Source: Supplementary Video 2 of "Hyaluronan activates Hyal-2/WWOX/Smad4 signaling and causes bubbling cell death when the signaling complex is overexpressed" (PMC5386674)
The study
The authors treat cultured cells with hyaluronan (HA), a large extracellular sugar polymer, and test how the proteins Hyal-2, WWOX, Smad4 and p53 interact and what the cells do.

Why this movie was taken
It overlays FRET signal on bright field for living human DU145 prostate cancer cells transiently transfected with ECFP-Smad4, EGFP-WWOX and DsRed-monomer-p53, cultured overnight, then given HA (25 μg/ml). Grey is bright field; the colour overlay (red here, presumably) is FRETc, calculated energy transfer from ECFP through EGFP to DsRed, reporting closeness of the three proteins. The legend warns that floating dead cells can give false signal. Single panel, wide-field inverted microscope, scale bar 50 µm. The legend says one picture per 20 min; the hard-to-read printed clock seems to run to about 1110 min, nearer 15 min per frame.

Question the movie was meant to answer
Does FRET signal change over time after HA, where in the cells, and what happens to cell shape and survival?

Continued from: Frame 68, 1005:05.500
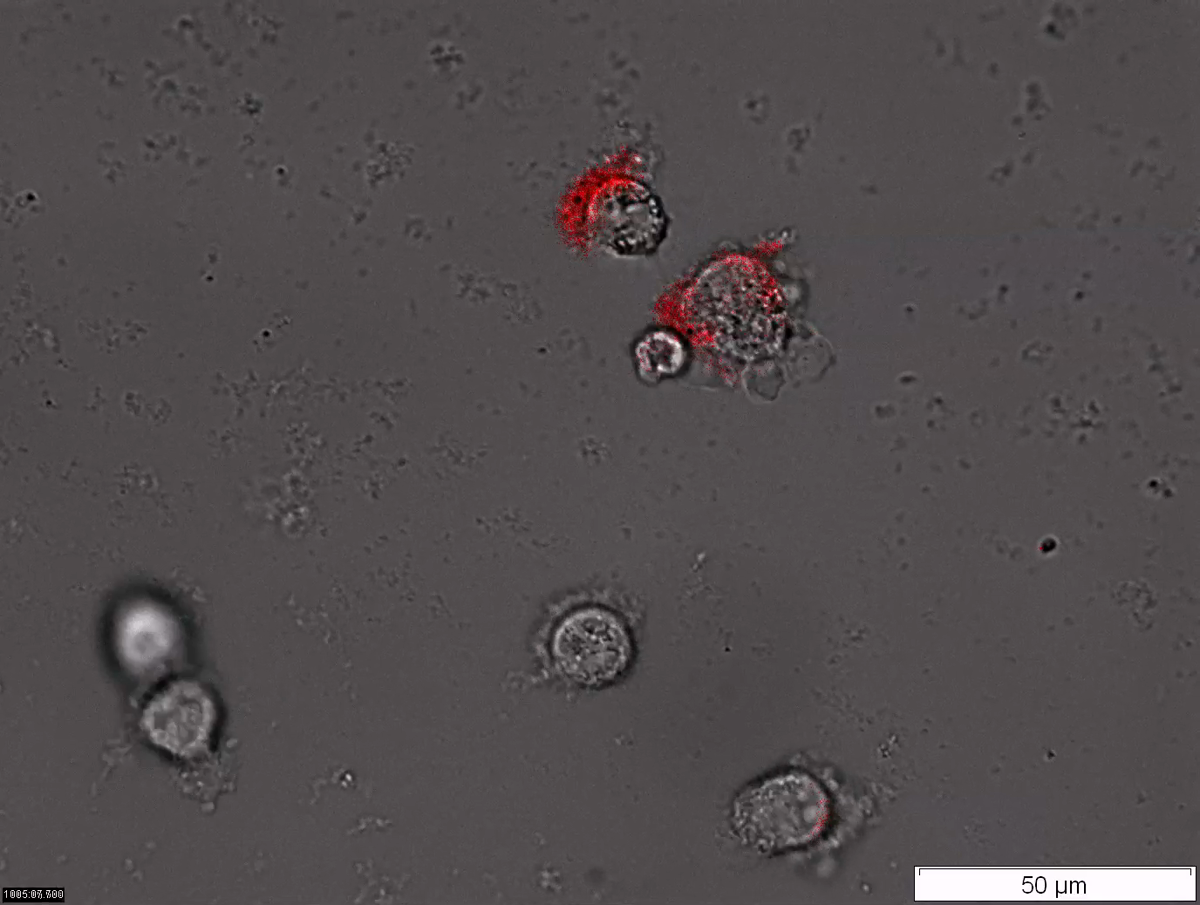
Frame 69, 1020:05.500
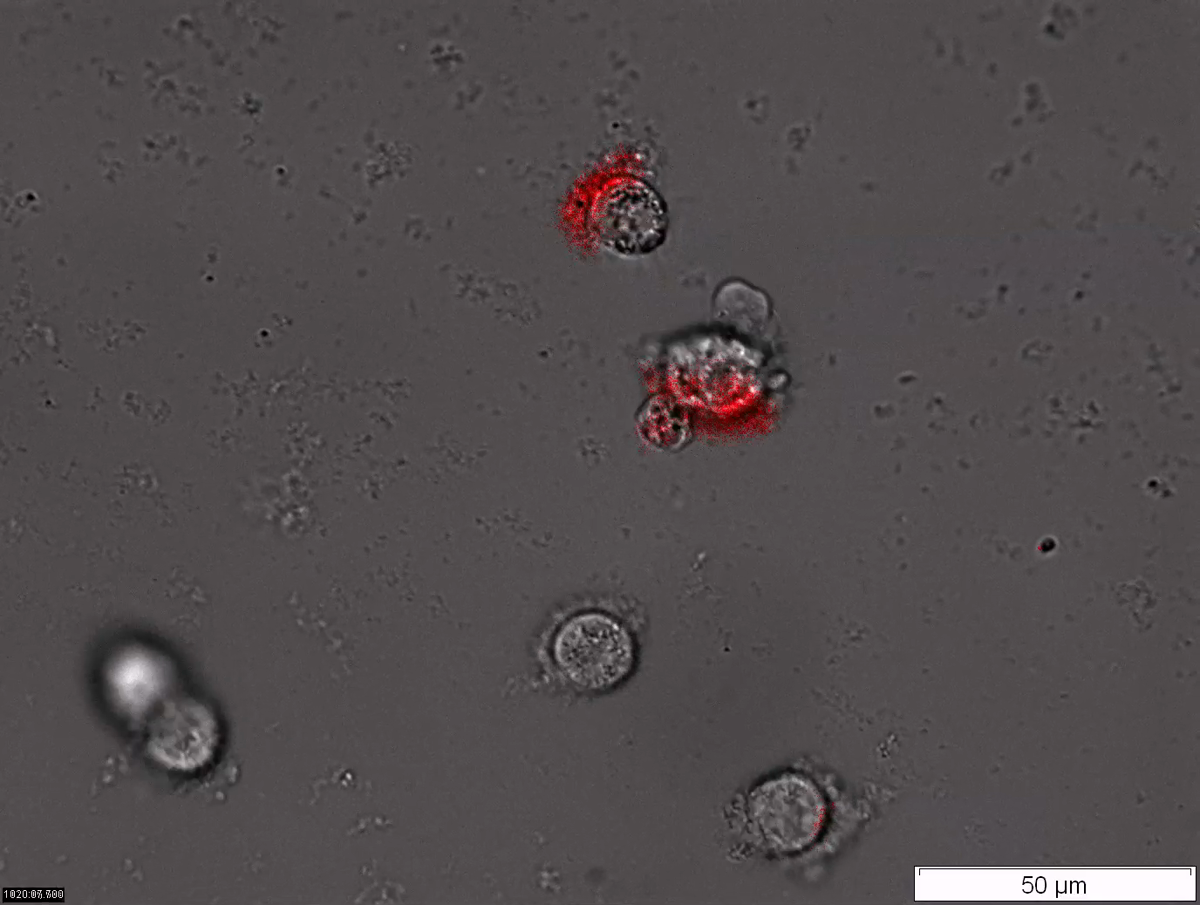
The larger FRETc-positive cell shifts about 14 µm away from the smaller one within a frame, and the rounded body moves almost equally far with it, which strengthens the case for a tether. Such a jump by a round, blebbing cell suggests rolling or sliding on weak attachments rather than crawling. Its Smad4-WWOX-p53 proximity signal now lies mainly on the side away from the smaller cell, consistent with cytoplasm turning with the cell. The rounded body gains FRETc, so it probably holds tagged cytoplasm, although focus may contribute. The thin-walled blebs are gone, and a smooth, FRETc-free bleb about 10 µm wide swells toward the smaller cell: the cortex is still failing, at a new site.

The smaller cell keeps its crescent beside a rounder, granule-filled body. The third cell rounds up while its edge signal changes little; a trace on a dark particle fixed to the dish makes edge background more plausible there.

The raised stacked cell leans over its partner, which again covers much of the bleb cluster.

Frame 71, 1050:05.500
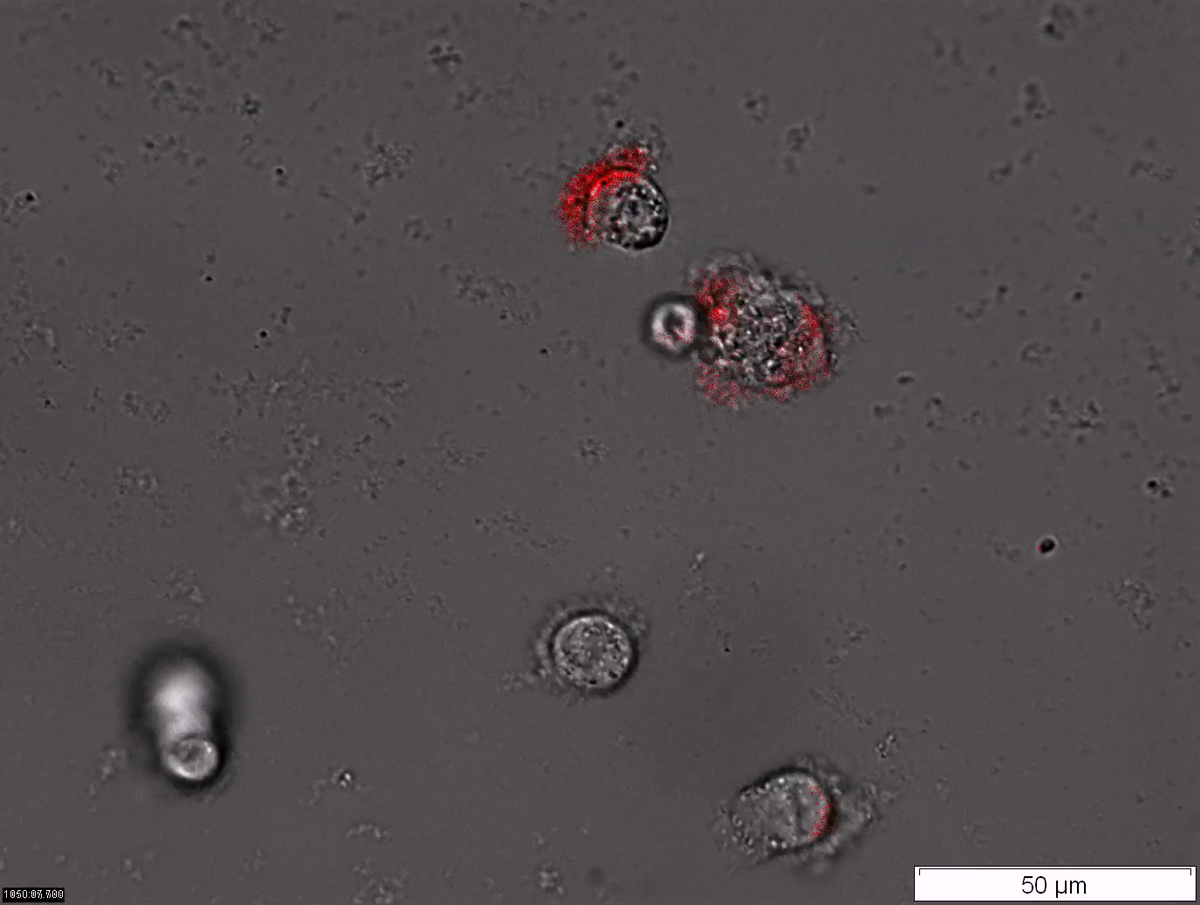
The larger FRETc-positive cell nearly loses detectable Smad4-WWOX-p53 proximity, then partly regains it a frame later, while the smaller cell keeps a strong crescent throughout. Unlike the overlay dropouts, this dip also appears in the FRETc-only record of the same experiment. The smaller cell and the third cell's edge weaken at the same moment, so part of it is shared across the field, but the larger cell loses much more than the smaller. The larger cell moves back toward its neighbour as the signal falls, then sideways as patches return beside the rounded body and along the far and lower margins. Rolling, tilt or local focus could explain the extra loss, although complex turnover remains possible.

The cell's large, smooth bleb disappears, probably by retraction or rupture, leaving a broader, granular body with a ragged edge. The rounded body stays beside it but travels more than 10 µm around it in the last step, further supporting a tether. It becomes refractile and keeps only a trace of FRETc, probably because it has risen out of focus.

The third cell's edge crescent almost vanishes, then strengthens as a broad, granular lobe lengthens the cell to nearly 20 µm on the opposite side; cortical bulging or spreading is likely. The stacked pair stays joined while swinging, with increasing overlap hiding the partner.

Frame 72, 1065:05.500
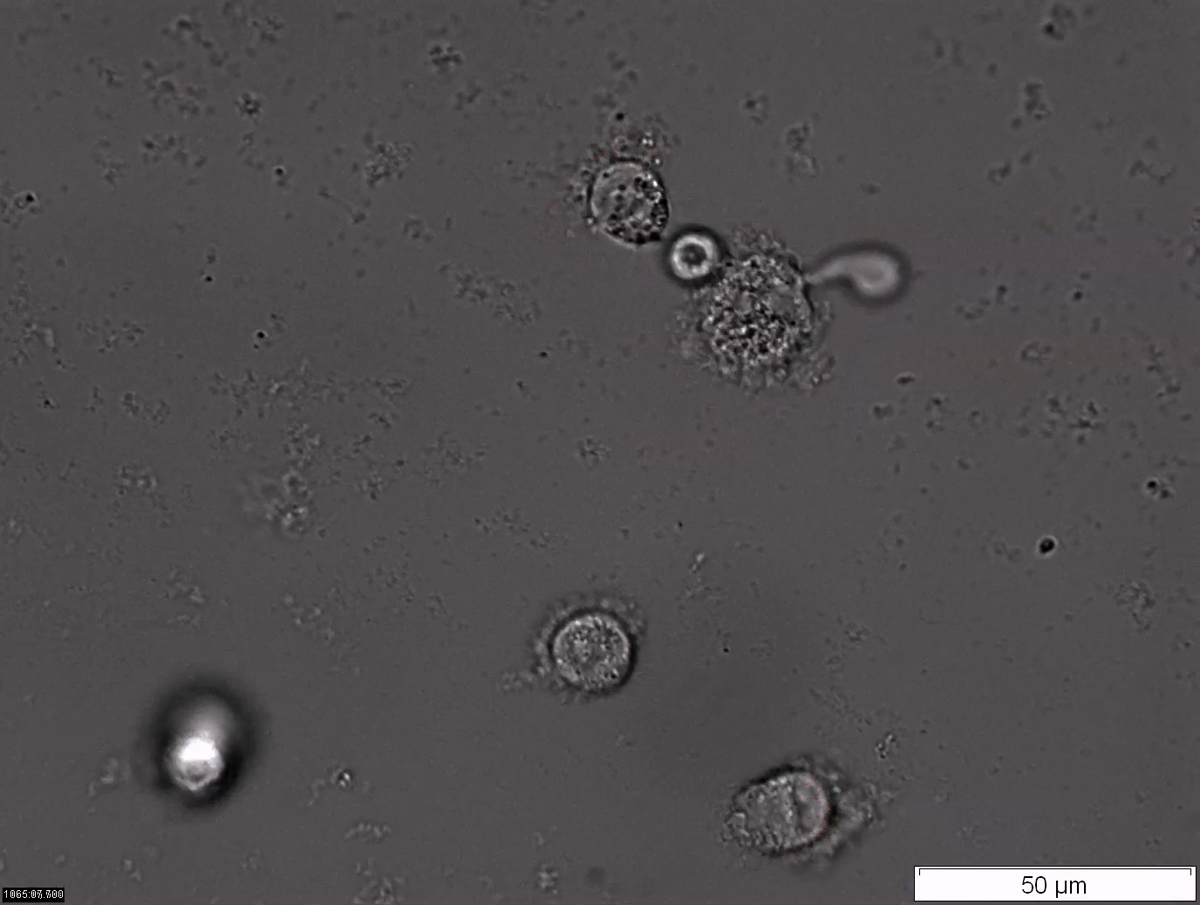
The cells almost certainly keep Smad4, WWOX and p53 close even though the overlay goes blank within one frame. The smaller cell's strong crescent, the larger cell's patches, the third cell's edge signal and the trace on the dark particle fixed to the dish all vanish together, while the FRETc-only record of the same experiment shows all of them still lit at this time. This is a display dropout, not dissociation.

The larger cell pushes out a smooth, club-shaped protrusion about 17 µm long, with a thin neck and a swollen, blurred tip that has probably risen above the focal plane. Pressure probably drives cytoplasm through a new weak cortical site, on the side away from the smaller cell. The rounded body swings more than 10 µm around the cell to lie between the two, still apparently tethered.

The raised stacked cell leans further over its partner. The other formerly linked cell stays round.

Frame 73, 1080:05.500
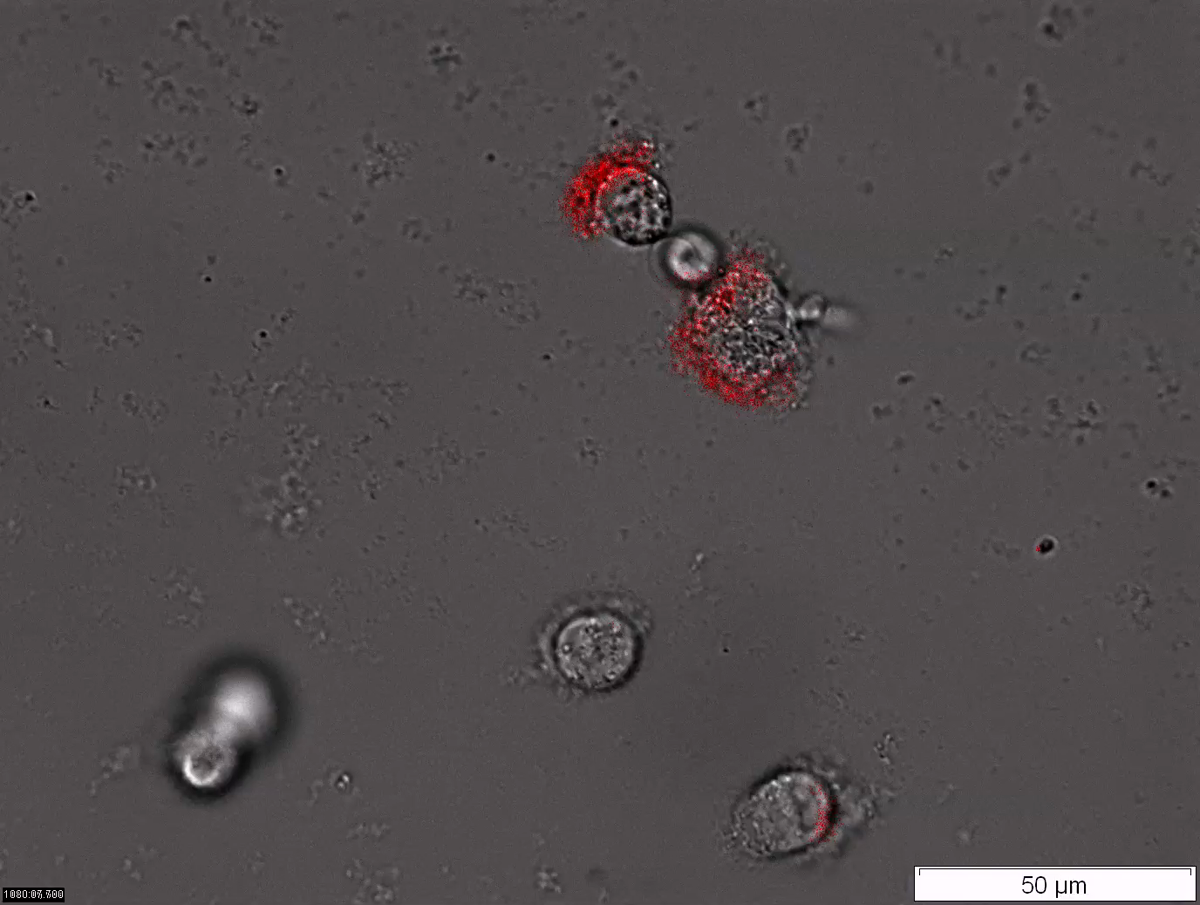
The cells' Smad4-WWOX-p53 proximity signal reappears all at once, in the places that held it before: the smaller cell's outer crescent, the larger cell's body and margins, and the third cell's edge. The trace on the dark particle fixed to the dish returns too, as expected after a display dropout in which the complexes never left. That particle's signal has grown over the same hours as the third cell's crescent, which keeps the crescent doubtful. In the larger cell, FRETc now follows the granular periphery facing away from the protrusion and leaves much of the central body dark, which gives no support for nuclear build-up.

The larger cell's club-shaped protrusion collapses within one frame to a short, beaded remnant about 10 µm long with a blurred end, probably by retraction or breakup of the swollen tip. It carries no clear FRETc. The rounded body stays wedged between the two cells.

The raised stacked cell swings off its partner, revealing it again, still joined by a narrow waist.

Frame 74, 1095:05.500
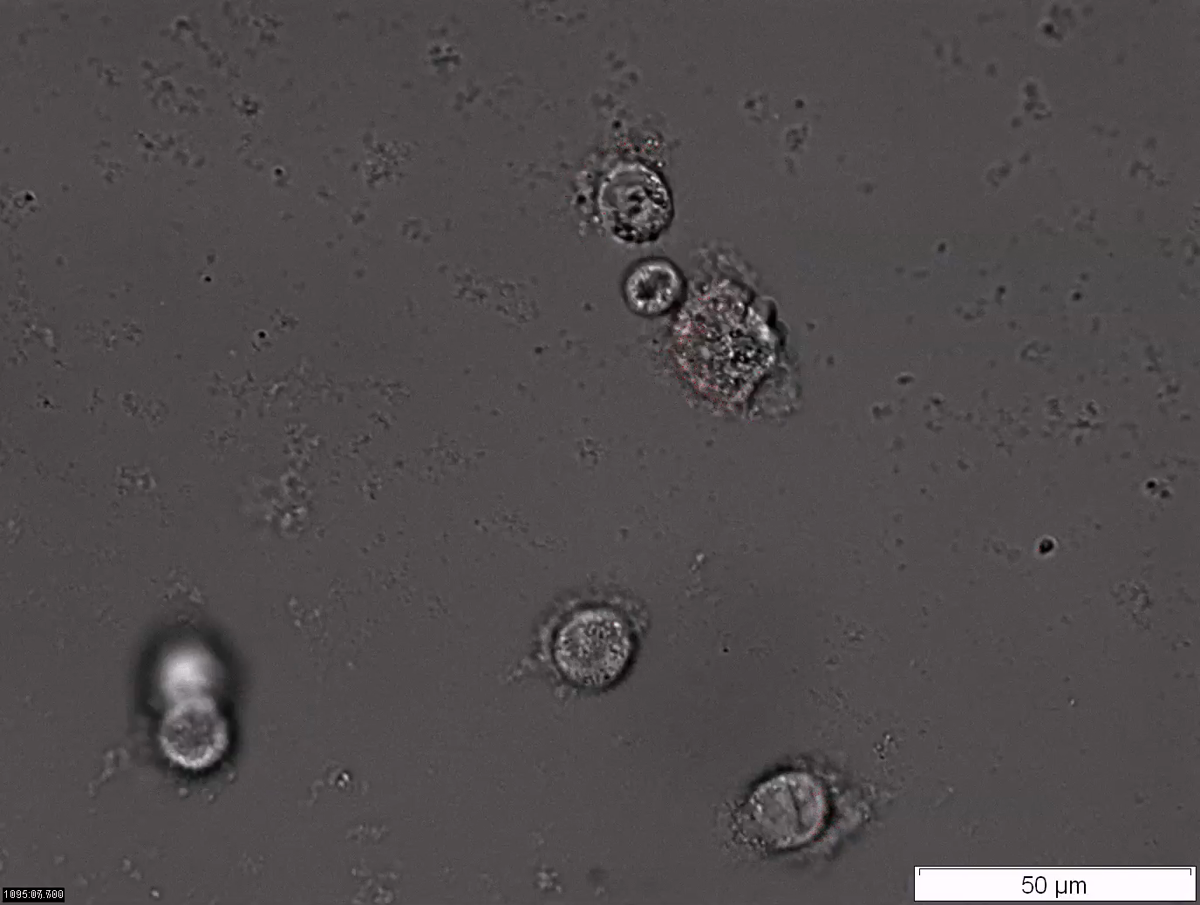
The cells again seem to lose nearly all Smad4-WWOX-p53 proximity within one frame, leaving only traces in the granular material beside the smaller cell, in the larger cell's body and at the third cell's edge. The FRETc-only record of the same experiment keeps all three lit, so this is another display dropout. With the overlay gone, the smaller cell's former crescent proves to overlie largely sparse granular material outside its smooth outline. This could be thin cytoplasm or shed debris, so signal there is weak evidence for complexes in a healthy cell body.

The larger cell loses its beaded remnant, probably by retraction or breakage, and becomes more compact but still ragged. The rounded body moves about 8 µm around it, comes into focus as a granular sphere without clear FRETc, and remains against the cell, consistent with a tether.

The third cell draws in its lobe and rounds up. The raised stacked cell swings around its partner, which looks broader, probably from less tilt; they stay joined.

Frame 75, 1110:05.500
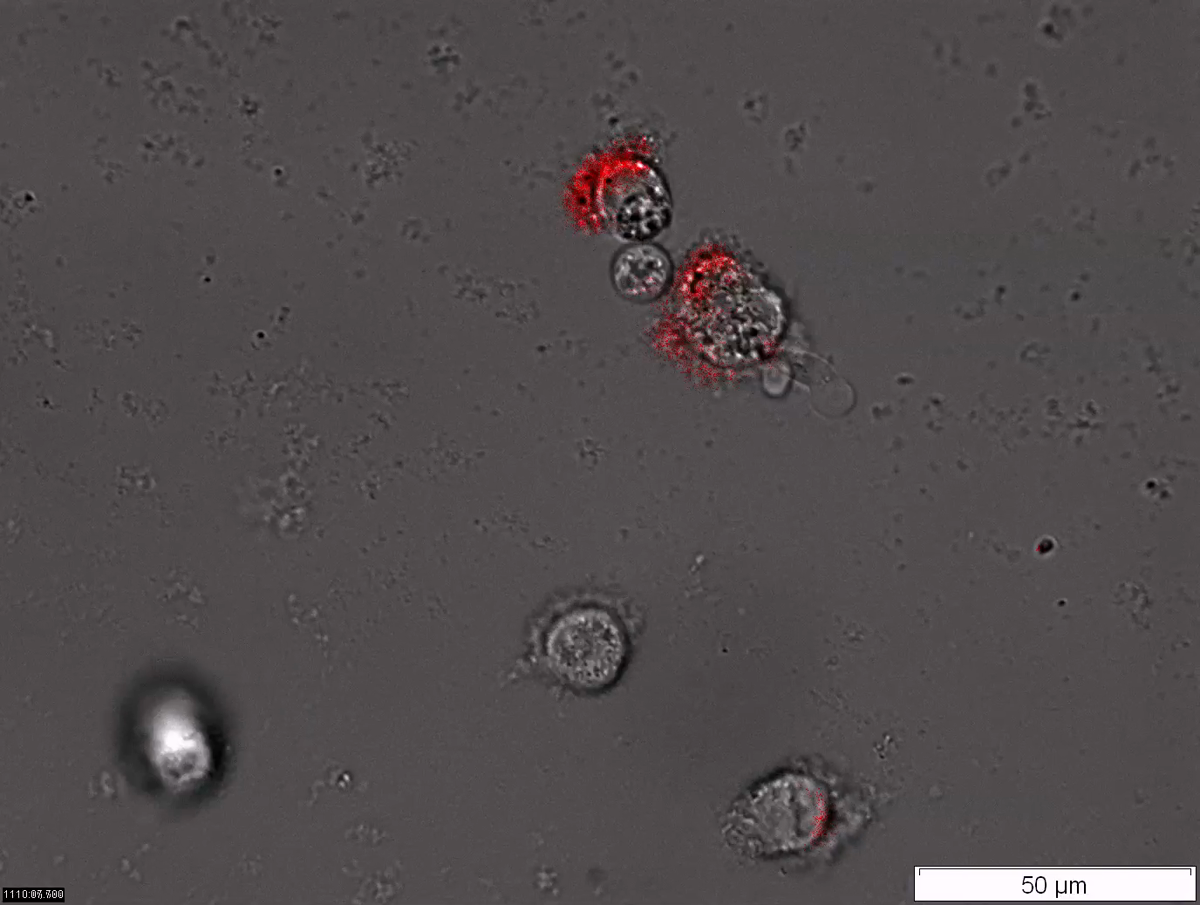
The cells' Smad4-WWOX-p53 proximity signal reappears together in familiar regions, along with the trace on the fixed dark particle, again as expected after a display dropout. The smaller cell carries FRETc mainly over granular material outside its outline, but an arc also follows the inner edge of its re-formed clear dome, so part of the signal belongs to the cell body. Its dark granules crowd to the opposite side, probably as the contents redistribute or the cell rolls.

The larger cell keeps signal along its granular, neighbour-facing margins and little in its centre, with no support for nuclear build-up. Opposite, it forms two nearly FRETc-free blebs, one thin-walled and about 15 µm long, so its cortex still fails locally. The rounded body, with traces of FRETc, now also lies against the smaller cell.

The third cell broadens again beside its doubtful edge signal, while its former sister stays dark in the overlay. The raised stacked cell leans over its partner. No cell has clearly detached or disintegrated.

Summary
Smad4, WWOX and p53 regulate growth and death. In other work, hyaluronan engages Hyal-2 and drives a Hyal-2-WWOX-Smad4 complex into the nucleus [PMC5138198]. FRETc here reports only proximity. DU145 cells start compact, with weak, patchy signal in two touching cells. It strengthens by 60 min and falls low at about 420-510. Many later near-blanks in the overlay, including 570, 660, 705, 780, 885, 975, 1065 and 1095 min, are absent from the FRETc-only record of the same cells (Video 1), so they are display dropouts. In that record, signal after about 570 min generally covers more area than in the first seven hours. One-frame blanking at 420 appears in both records, and a larger-cell dip at 1035 is also shared. A third cell gains a faint, doubtful edge crescent from about 870.

The larger FRETc-positive cell extends a thin membrane process by 135 min and blebs from about 180, later forming and losing fingers up to about 28 µm, probably as pressure finds successive weak sites in its cortex. The two cells separate by 630. The formerly linked pair lose their strand early, perhaps by abscission, and round up by 570. A pair stacked from the start swings but stays joined. No cell clearly detaches or disintegrates by 1110.

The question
The movie answers partly. FRETc is much stronger late than at the start, rising in two stretches with a low between. The same laboratory describes such phases and reads them as Smad4-WWOX first and p53 joining after about 7 h [PMC5864757]; this overlay cannot separate them. Signal lies over granular cytoplasm, cell margins and granular material beside the smaller cell, with no clear nuclear build-up, matching their report of blebbing without nuclear entry or death [PMC5138198], although no nuclear or death marker is shown. The signal-free stacked pair also bleb, so detectable complexes are not required. The companion controls labelled as showing no signalling (dominant-negative WWOX, dominant-negative p53, fluorophores alone) still display FRETc patches or crescents, extensive with dominant-negative p53, perhaps from dead cells. Without untreated cells or expression levels, neither signal nor blebbing can be attributed to hyaluronan.

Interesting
1. The larger cell blebs and recovers for over 15 hours, with fingers at changing sites. This could mean repeated cortical rupture and repair, or slow death. Blebbing is clear; its cause is uncertain. Imaging F-actin and myosin, with annexin V, a caspase reporter and a membrane-integrity dye, would separate these, as would a myosin inhibitor.

2. A bulge at 795 becomes a rounded body about 10 µm wide by 870 and travels around its parent until 1110, with traces of FRETc. It may be a tethered bleb or an unreleased apoptotic body holding tagged cytoplasm. A tether is likely but unseen. Membrane dye, DNA stain and photobleaching of the body would test continuity.

3. The stacked pair pivots around a nearly fixed bleb cluster, exposing beaded strands at 780. Retraction fibres may anchor it while the cells cling together. I am moderately confident of the anchor, less of sisterhood. Integrin and E-cadherin imaging, local strand cutting and earlier lineage tracking would test both.

